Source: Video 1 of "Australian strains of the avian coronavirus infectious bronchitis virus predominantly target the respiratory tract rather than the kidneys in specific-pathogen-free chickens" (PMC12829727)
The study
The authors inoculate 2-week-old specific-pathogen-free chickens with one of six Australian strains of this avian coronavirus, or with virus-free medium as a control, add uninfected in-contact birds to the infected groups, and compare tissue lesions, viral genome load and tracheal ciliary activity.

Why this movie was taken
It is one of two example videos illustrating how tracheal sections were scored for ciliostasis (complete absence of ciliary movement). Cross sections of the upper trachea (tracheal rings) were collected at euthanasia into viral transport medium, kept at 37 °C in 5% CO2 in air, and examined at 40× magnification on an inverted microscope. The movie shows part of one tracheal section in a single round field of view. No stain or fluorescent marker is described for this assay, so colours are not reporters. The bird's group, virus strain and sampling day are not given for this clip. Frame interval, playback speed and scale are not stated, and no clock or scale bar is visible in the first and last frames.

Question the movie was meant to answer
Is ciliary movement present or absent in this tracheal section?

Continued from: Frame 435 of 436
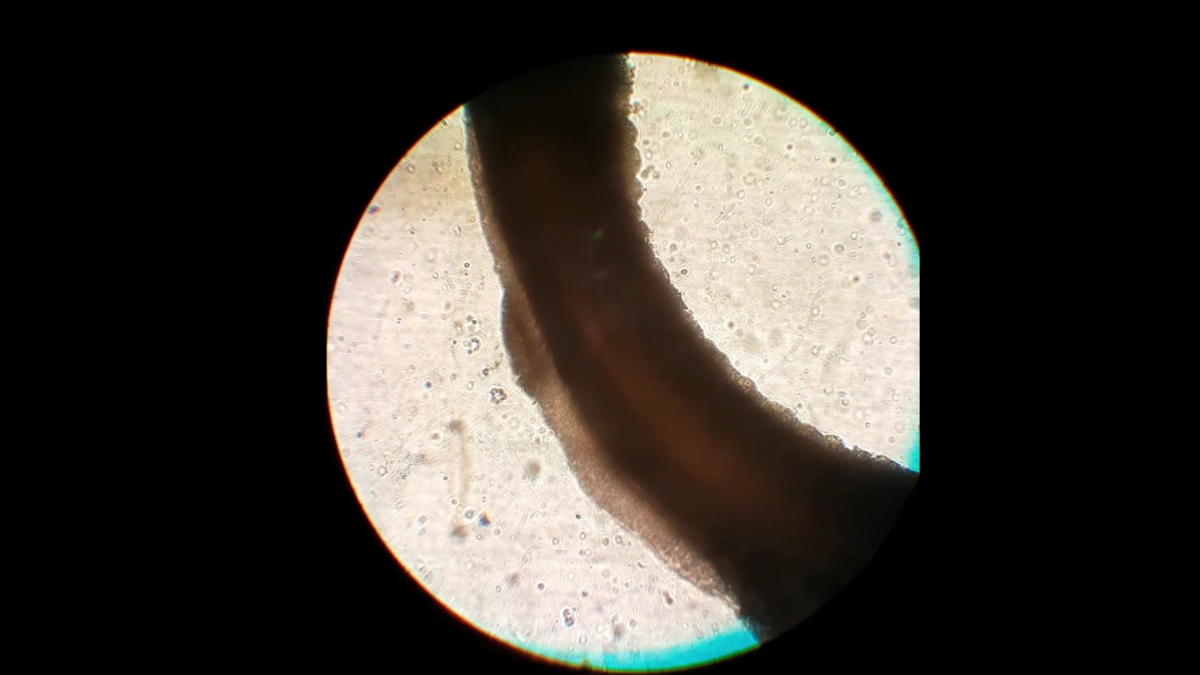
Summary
In the chicken trachea, ciliated cells of the luminal epithelium use dynein and ATP to bend their cilia in coordinated waves that move mucus toward the larynx. Infectious bronchitis virus can damage these cells and stop that clearance. Here a tracheal ring in medium kept its scalloped and lobed mucosa from frame 1 to frame 435, with no bulk shedding and no contraction of the wall; elapsed time is unknown. Along that stable surface the luminal border flickered throughout, brightening and darkening in fine patches about once every six to eight frames. The unciliated outer wall lacked this rhythm.

The medium was moving too. Outside the ring, most bodies had settled, but others streamed in one direction along the outer wall from the first frames. A granular cluster entered this stream between frames 197 and 243 and travelled about 1.2 wall thicknesses by frame 435. In the lumen, most bodies stayed put while roughly an eighth to a quarter of those that could be followed crept slowly in mixed directions. Repeated light-path shifts (for example, frames 129, 266 and 288) hid and revealed bodies without clearing them.

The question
Ciliary movement is present. The authors class the section as negative for ciliostasis, and the frames support this independently: the rhythmic flicker recurs from early frames to the end (for example, frames 31 to 94 and 353 to 434), over most of the visible mucosa, and is absent both from the outer wall and from the luminal border in the authors' ciliostasis-positive example. Individual strokes are not resolved. The frame rate is not stated; if the clip were 30 frames per second in real time, the cycle would be near 4 Hz, and beats faster than half the frame rate would appear slowed. Beating strength, the unseen part of the ring and the bird's infection status cannot be inferred.

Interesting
1. A stream runs along the unciliated outer wall throughout and carries a granular cluster. Return flow from the ciliated lumen, convection and handling are all possible. Confidence that it flows is high; confidence in the cause is low. Tracer beads could be tracked on both sides, with beating stopped by a dynein inhibitor in a matched ring.

2. Broad lobes lie beside a finely granular stretch of mucosa, and the flicker is stronger toward the granular end. Denser or more vigorous cilia could explain this, as could better focus or contrast. Confidence in the stronger flicker is moderate; its cause is unknown. High-speed imaging of both stretches, followed by histology of the same ring with staining for cilia, mucus and viral antigen, would test this.

3. Slow, disordered drift occurs in this lumen, whereas under one percent of bodies in the ciliostasis-positive example move in the same way. Ciliary stirring would explain the contrast, but these are two single dishes that may differ in convection. Confidence in the contrast is moderate; the cause is unproven. Several rings of each score, filmed at 37 °C and near 41 °C, could separate these. The clump beside the mucosa stays put despite the beating, so it is probably tethered or stuck.

